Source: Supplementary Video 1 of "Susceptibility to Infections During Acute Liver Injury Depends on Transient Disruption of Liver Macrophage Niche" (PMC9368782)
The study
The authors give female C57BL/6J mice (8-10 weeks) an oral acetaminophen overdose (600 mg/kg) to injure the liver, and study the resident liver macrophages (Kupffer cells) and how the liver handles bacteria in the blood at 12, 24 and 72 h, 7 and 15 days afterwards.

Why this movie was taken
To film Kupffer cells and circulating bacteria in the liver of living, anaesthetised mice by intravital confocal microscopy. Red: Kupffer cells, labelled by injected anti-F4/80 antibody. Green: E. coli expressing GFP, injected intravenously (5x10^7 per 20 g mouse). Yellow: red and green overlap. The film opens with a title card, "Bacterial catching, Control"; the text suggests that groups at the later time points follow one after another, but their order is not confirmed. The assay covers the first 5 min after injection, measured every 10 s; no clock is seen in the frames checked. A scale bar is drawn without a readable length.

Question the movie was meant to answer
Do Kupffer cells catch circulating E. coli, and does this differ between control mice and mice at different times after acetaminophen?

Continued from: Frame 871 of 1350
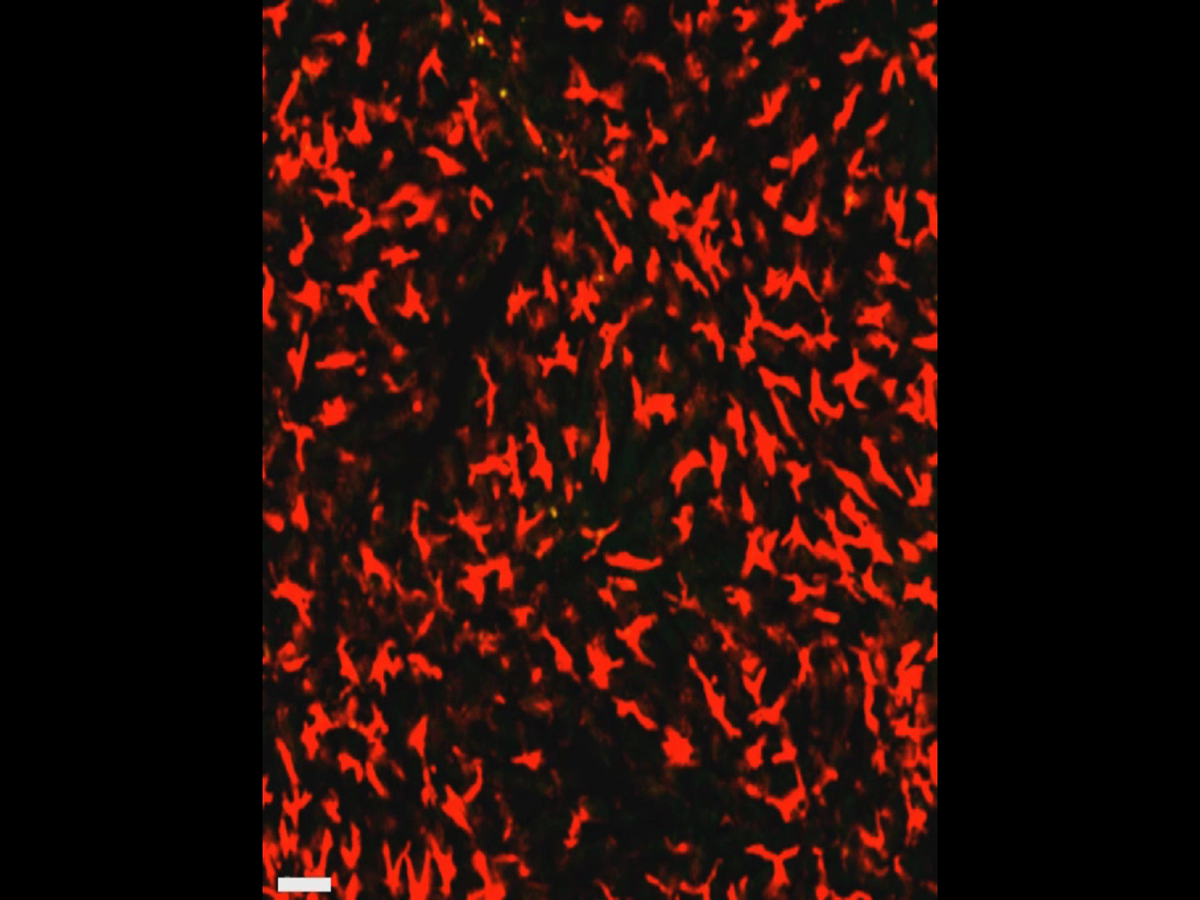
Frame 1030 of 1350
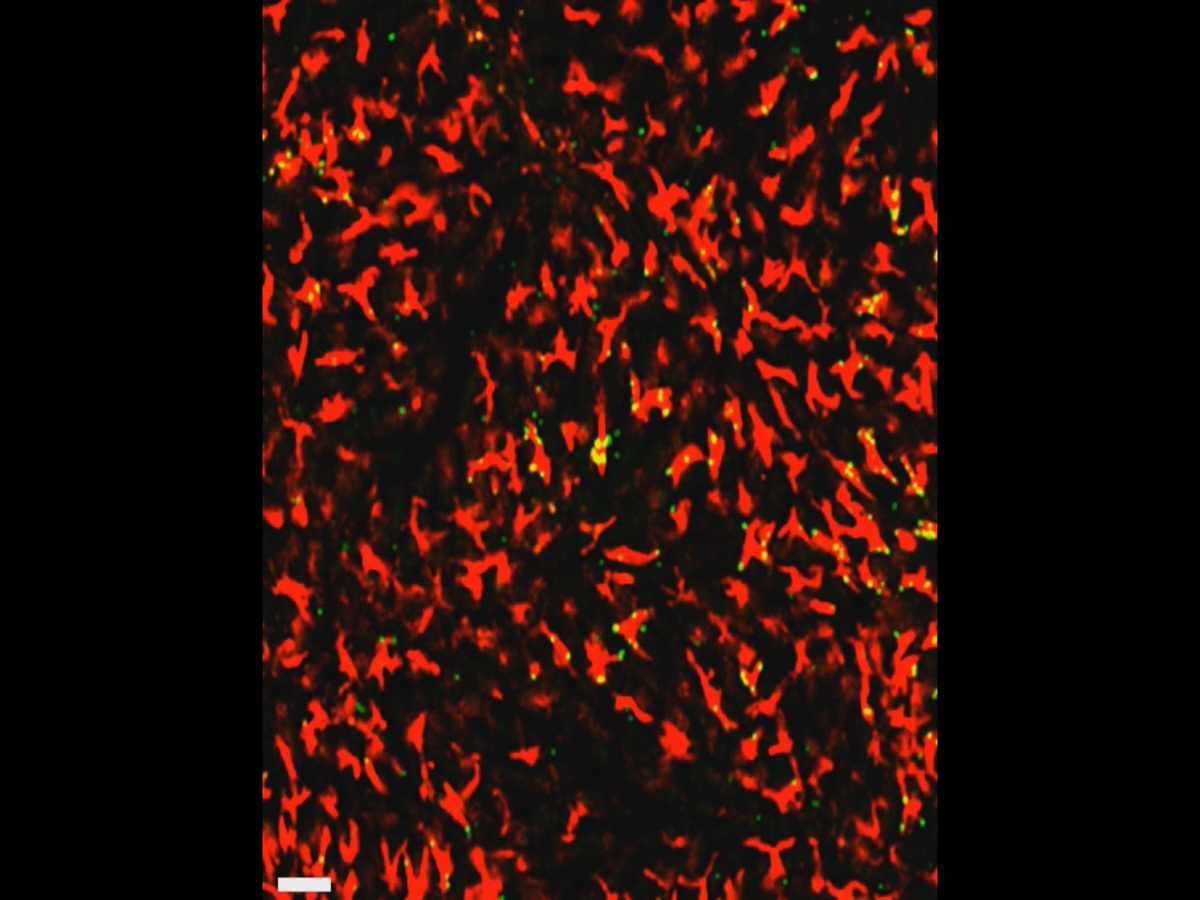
At 7 days after acetaminophen, the macrophages catch E. coli strongly, so the recovered capture seen at 72 hours is not confined to that one liver. Bacteria reach them early in this interval and settle on F4/80-positive bodies and processes. Many stay as others join them, and an elongated cell near the centre becomes heavily coated, much like the loaded control cell. The macrophages themselves keep their places and shapes. This fits effective binding, probably through restored receptors and complement, but uptake or killing cannot be judged.

The catch builds quickly, then more slowly. Free bacteria are still scattered through the tissue at the end, so the blood is not yet cleared. Many macrophages on one side and near the centre carry several bacteria, while many lower and opposite-side cells carry few or none despite being dense. Uneven sinusoidal delivery probably contributes, though binding capacity may differ. The strip without macrophages gains little bacterial signal, which does not settle whether it is a venule or unrepaired tissue.

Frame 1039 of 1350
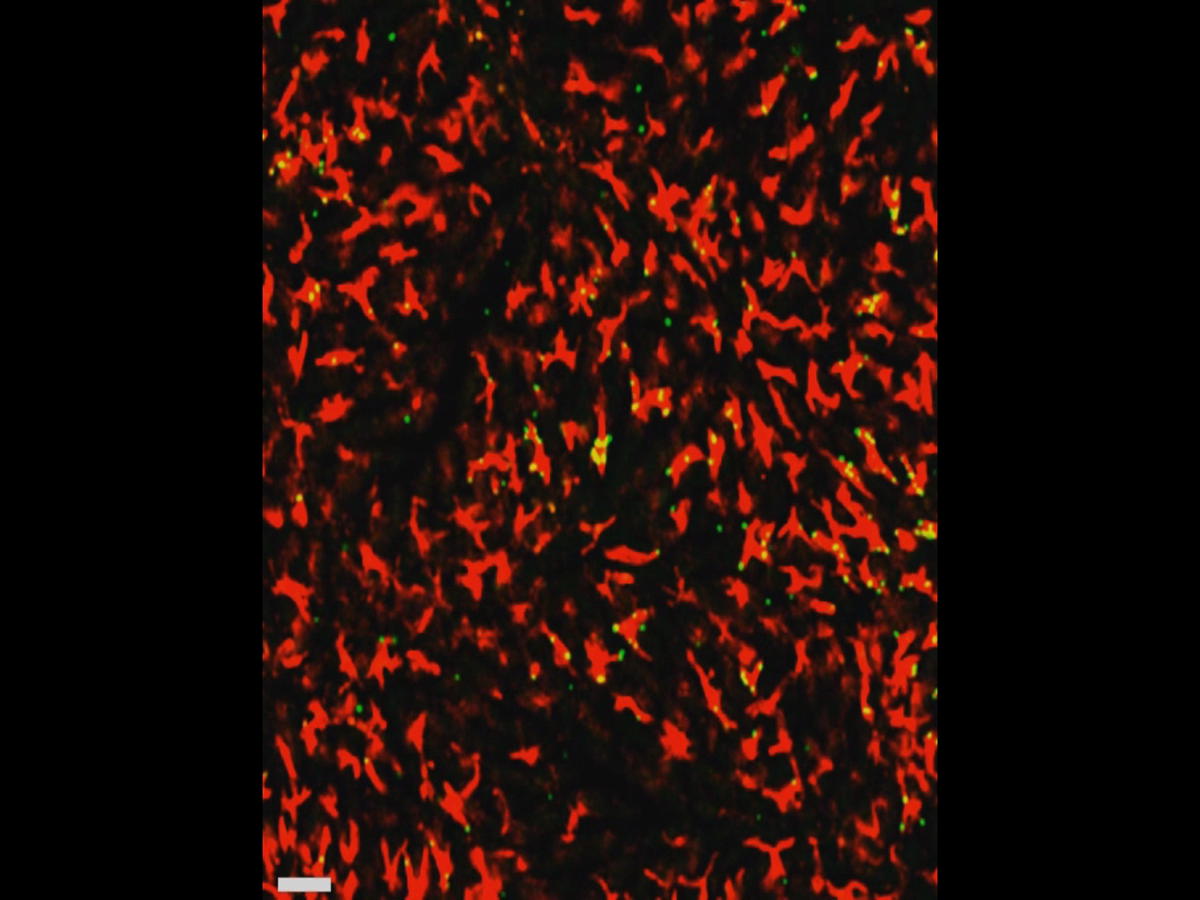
The 7-day macrophages keep hold of their E. coli to the end of this stretch, which suggests firm binding rather than brief contact. The coated cell near the centre and the loaded cells around it keep nearly the same bacteria in nearly the same places, while many of the unattached bacteria between cells change position or disappear. Those beside the coated cell leave without obviously adding to its load, so they were probably carried on by the flow, although capture or a move out of focus is possible.

A few contacts are new, including one on a star-shaped cell above the centre and one at the top of a branched cell. They appear too late to tell whether they last, but they fit slow, continuing capture from blood that still carries bacteria. The slight dimming at the end affects the whole picture, as in the earlier edited fades, so it does not mean F4/80 loss or bacterial killing.

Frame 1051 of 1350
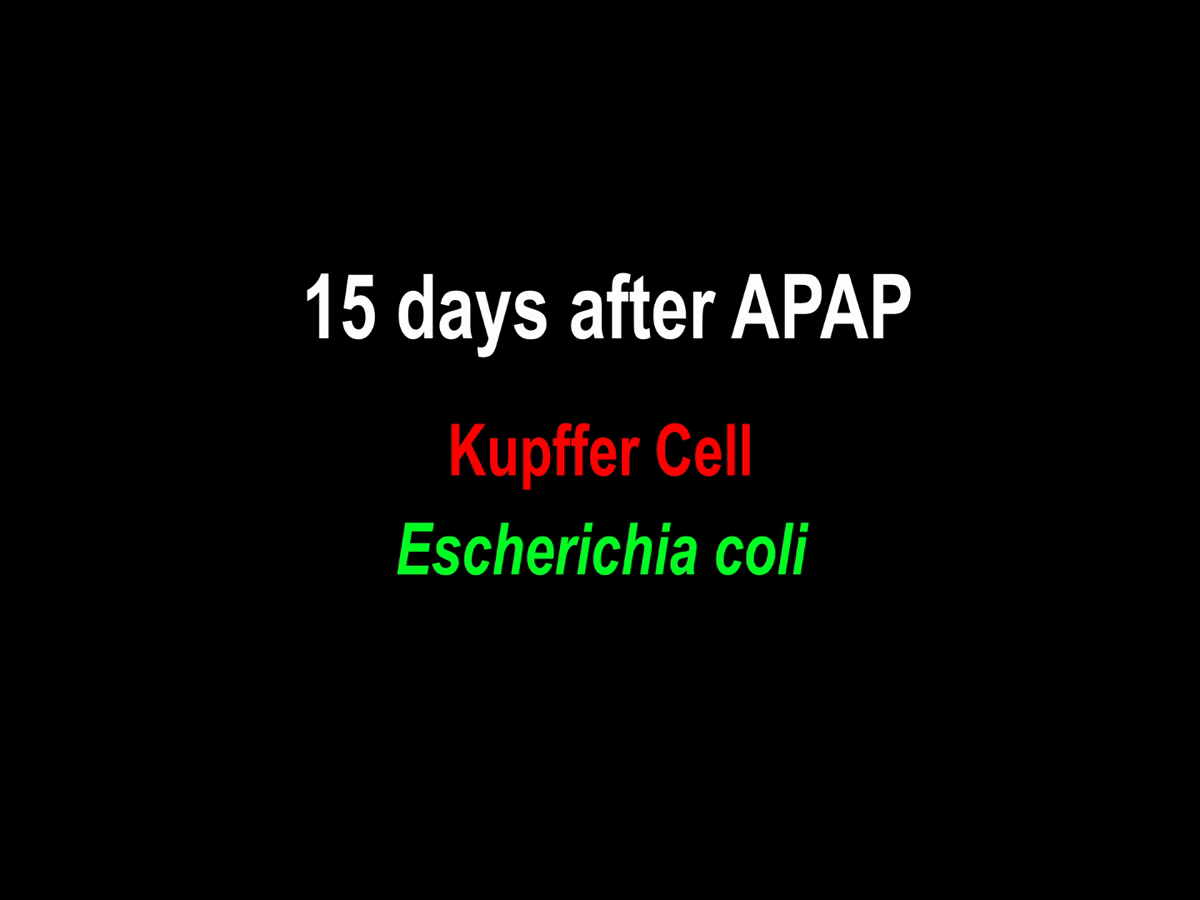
The 7-day macrophages hold their catch for as long as they can be seen. The coated cell near the centre and its loaded neighbours keep their E. coli in place, while a few unattached bacteria vanish and others appear in new gaps, so some bacteria are probably still circulating past them. Both signals dim together in the edited fade, which is neither F4/80 loss nor bacterial killing.

The next liver is 15 days past acetaminophen, with no tissue visible yet. In other studies, lobular structure is largely normal by then and the Kupffer cell niche is filled, mostly by self-renewed residents, with any remaining monocyte-derived cells having had time to mature. If the recovery at 72 hours and 7 days lasts, E. coli should settle and stay on many F4/80-positive cells. Sparse, short-lived contacts on dense macrophages would instead suggest a late functional defect, or differences between mice, fields or bacterial delivery.

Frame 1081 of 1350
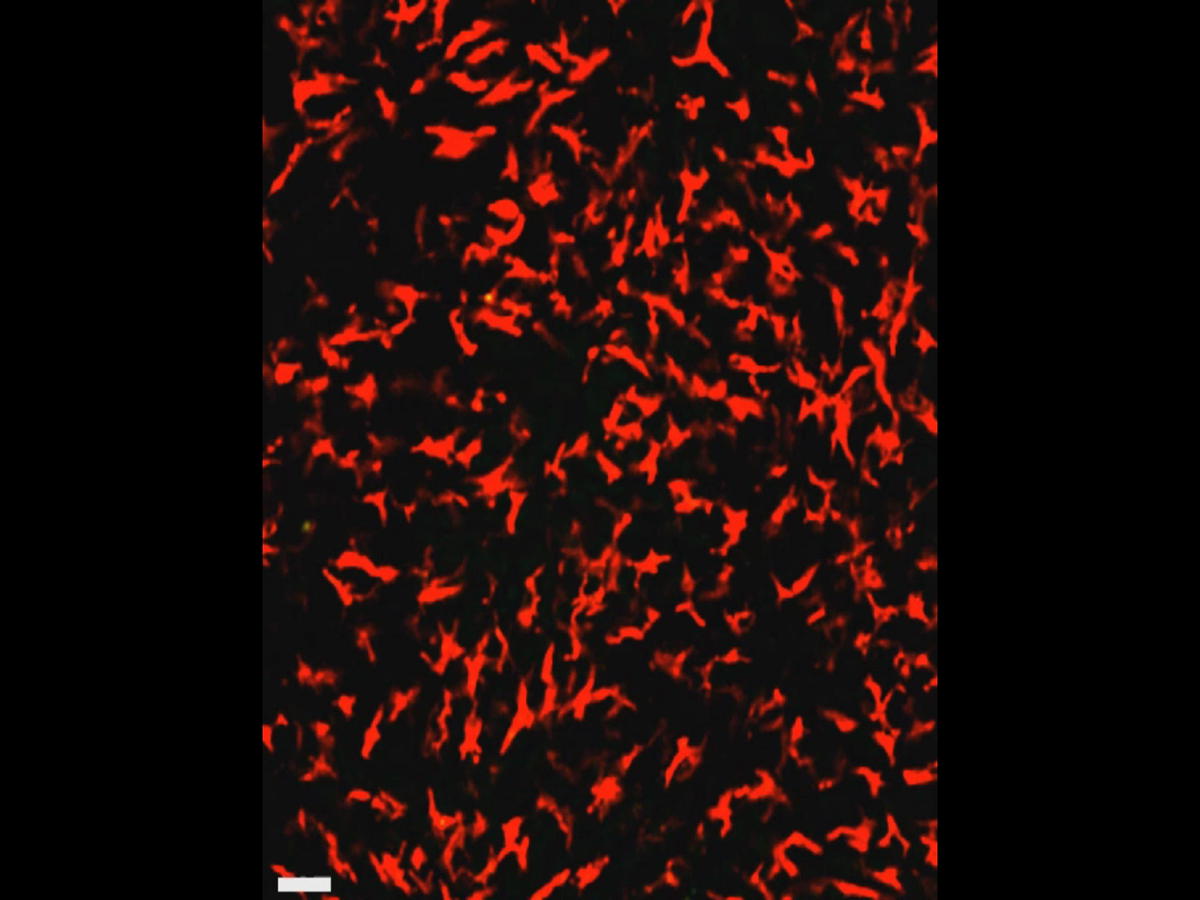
At 15 days after acetaminophen, this liver has a dense population of F4/80-positive macrophages, and essentially no free E. coli have reached them yet. Branched and elongated cells occupy nearly the whole tissue, and many near the upper and lower edges run roughly parallel, as expected along sinusoids. This fits a filled Kupffer cell niche after repair, probably mostly residents by now, though F4/80 cannot show their origin.

Smaller gaps with few labelled cells remain beside the centre and toward the upper side. They may be venules cut in section, and the control liver had such a zone too, so they are not evidence of lasting injury.

One small double-signal spot sits beside a macrophage near the central gap, and a fainter one lies near the side edge with little F4/80 around it. With no other bacteria about, both are probably autofluorescent, though a very early arrival is possible. They serve as background: this liver's capture must be judged from new GFP spots that settle.

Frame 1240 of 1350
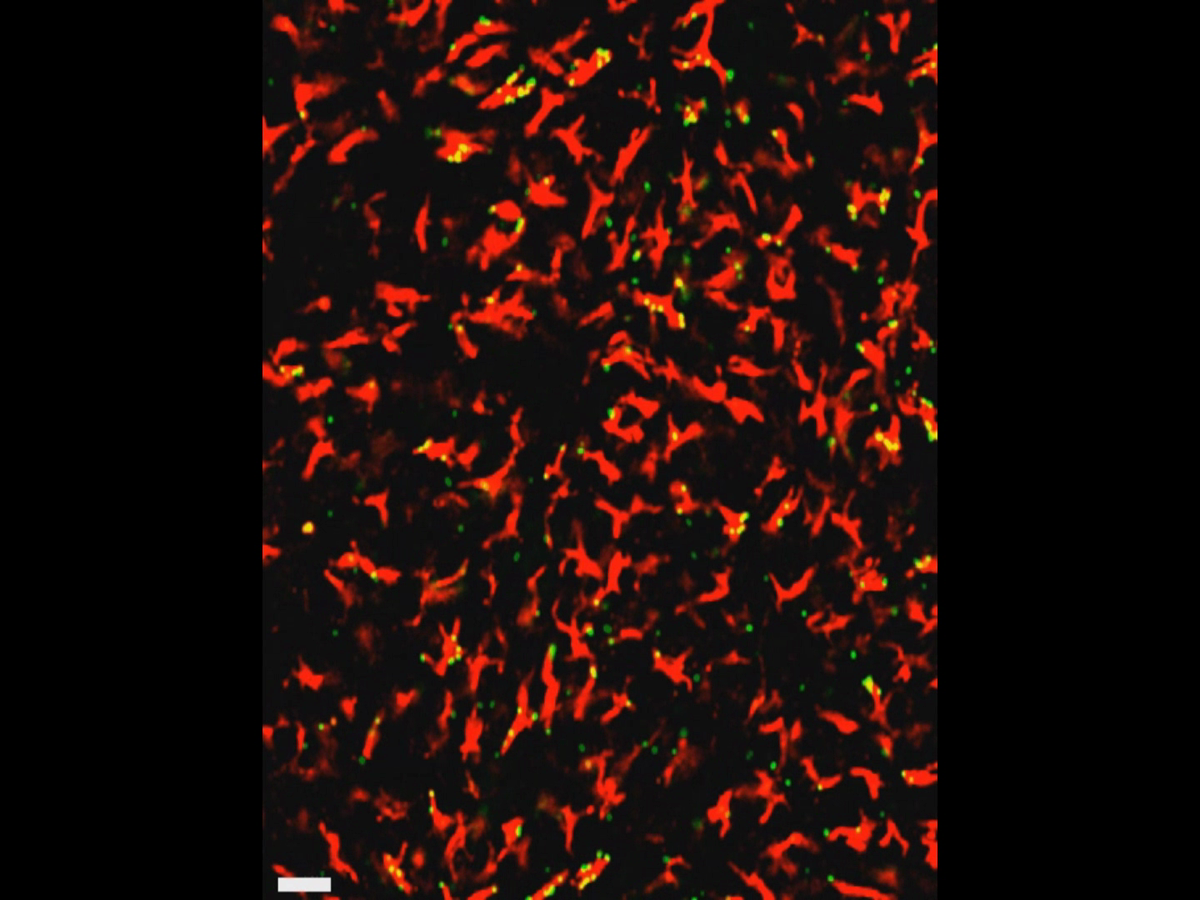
The 15-day macrophages catch E. coli across most of this liver, so the recovery seen at 72 hours and 7 days is also present here. After a stretch without new bacteria, about a hundred arrive almost at once, some in the central gap, and they soon settle on F4/80-positive bodies and processes. A branched cell beside the gap gains bacteria at both ends, then holds them as others join. The load builds fastest early, then slowly, to well over a hundred bacteria that stay put. It is shared among about three in ten macrophages, while the rest remain empty.

Bacteria in the central gap keep being replaced, up to nine or so at a time, then almost disappear while attached ones stay. The gap is therefore probably perfused, perhaps a venule, and its emptying fits capture depleting the blood, although supply or focus could also change. Free bacteria persist elsewhere, so clearance is incomplete.

The double-signal spot near the side edge only brightens in place, consistent with autofluorescence shifting into focus. Small changes in macrophage outline also suggest focus drift. Killing cannot be judged.

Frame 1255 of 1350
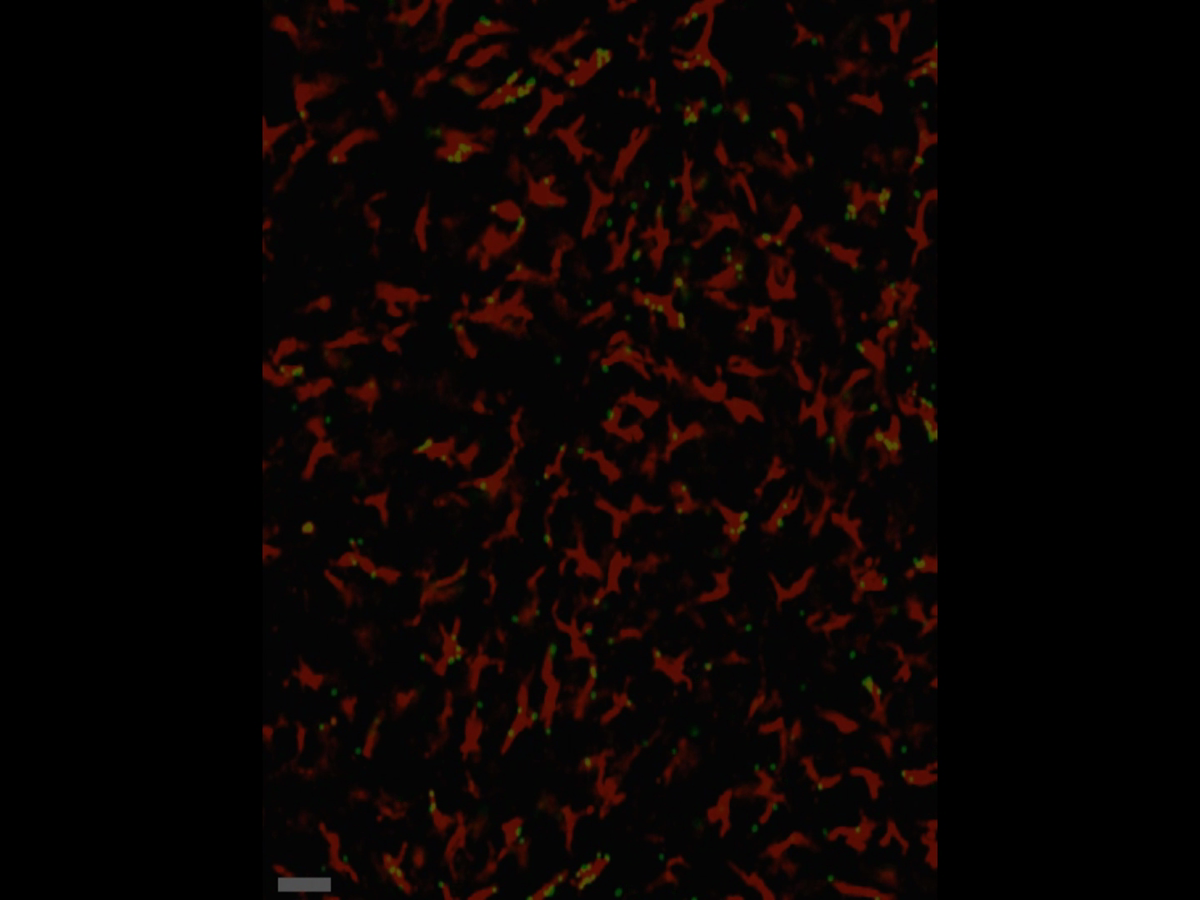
The 15-day macrophages hold their E. coli until the sequence fades, as they did at 7 days, so binding in this repaired liver looks firm. The branched cell beside the central gap keeps its row of bacteria and the pair at its lower end, and the heavily loaded cells near the upper edge keep theirs. Many unattached bacteria between cells disappear or turn up in new places, so some are probably still circulating.

Just above the gap, a few bacteria with no clear F4/80-positive partner also stay put. Sinusoidal endothelium or a macrophage out of focus may be holding them, so lodging outside visible macrophages is not unique to the injured livers at 12 and 24 hours. One bacterium appears late in the nearly emptied gap, which supports its being perfused and shows that clearance is still incomplete.

Both signals then dim together in the edited fade, which is neither F4/80 loss nor bacterial killing.

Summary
The liver filters blood by holding macrophages still in the sinusoids while flow brings bacteria to them. In the control liver (frames 43-211), *E. coli* settled and stayed on F4/80-positive Kupffer cells: about ninety were held at the plateau, roughly one cell in five was loaded, and one cell was coated. At 12 h after acetaminophen (253-421) and 24 h (463-631), many macrophages remained and bacteria reached the tissue, but only about ten to fifteen were held on macrophages, and two to three times as many came to rest between them. At 72 h (673-817), 7 days (871-1051) and 15 days (1081-1255), about 120 to 150 were held on macrophages, gained quickly and then slowly, and kept until the sequences ended, though free bacteria persisted.

The likeliest reading is that binding failed early and recovered by 72 h, perhaps through receptors, complement or monocyte-derived replacements. F4/80 cannot show macrophage origin, and overlap cannot show ingestion or killing. The movie has no clock, but each group plays about 29 images, which would fit the stated 5 min at 10 s per image; on that inference the control load was mostly built within about two minutes.

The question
Kupffer cells do catch circulating *E. coli*, clearly in the control (43-202). Capture is much weaker in the 12 h and 24 h fields and strong at 72 h, 7 and 15 days. Late in each sequence, about two thirds to four fifths of visible bacteria lie on macrophages in the control and the three later groups, against about a fifth at 12 and 24 h, little above the eighth or so expected by chance. F4/80-positive area is a quarter to a third below control at 12 and 24 h, too little to explain a drop in held bacteria of more than sixfold. A companion 3D movie of the same study likewise shows bacteria mainly between sparser macrophages at 12 and 24 h.

The limits are one field per group, differing focus, contrast and bacterial arrival, and autofluorescent spots that precede the bacteria. The view after frame 820 replays the bacteria-free opening of the 72 h sequence and must be left out. In another acetaminophen study, capture was still reduced at 72 h (PMC7880414), so the recovery time needs several mice.

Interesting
1. Macrophage presence and capture separate. At 12 and 24 h, bacteria reach F4/80-positive cells but rarely stay, which could mean lost receptors, low complement or altered flow. After the same oral dose, Kupffer cells took up more latex particles at 12 h while fewer centrilobular sinusoids carried flow in the hours before (PMC2410252), so a general loss of phagocytosis is unlikely. I am confident of the weak retention in these fields, but unsure of the cause. CRIg staining, C3 measurement, control serum given to injured mice, and flow tracers would separate these.

2. Neighbouring macrophages carry very different loads. Even in the control and at 7 days, some cells are coated while about three quarters or more hold none. This could reflect local perfusion, position in the lobule or specialised cells. I am confident of the unevenness within these fields. Plasma tracer, zonal markers and per-cell receptor staining would test it.

3. Some bacteria hold their places without a visible macrophage. Their number is similar in the control, at 24 h and at 15 days (about 25 to 35), somewhat higher at 12 h (over 40) and lowest at 7 days; at 12 and 24 h they outnumber those held by macrophages. Endothelium, neutrophils or congested sinusoids could hold them, or a macrophage could be out of focus. My confidence in a true second trap is low to moderate. Imaging in depth with endothelial and neutrophil labels, with and without Kupffer cell depletion, would decide.

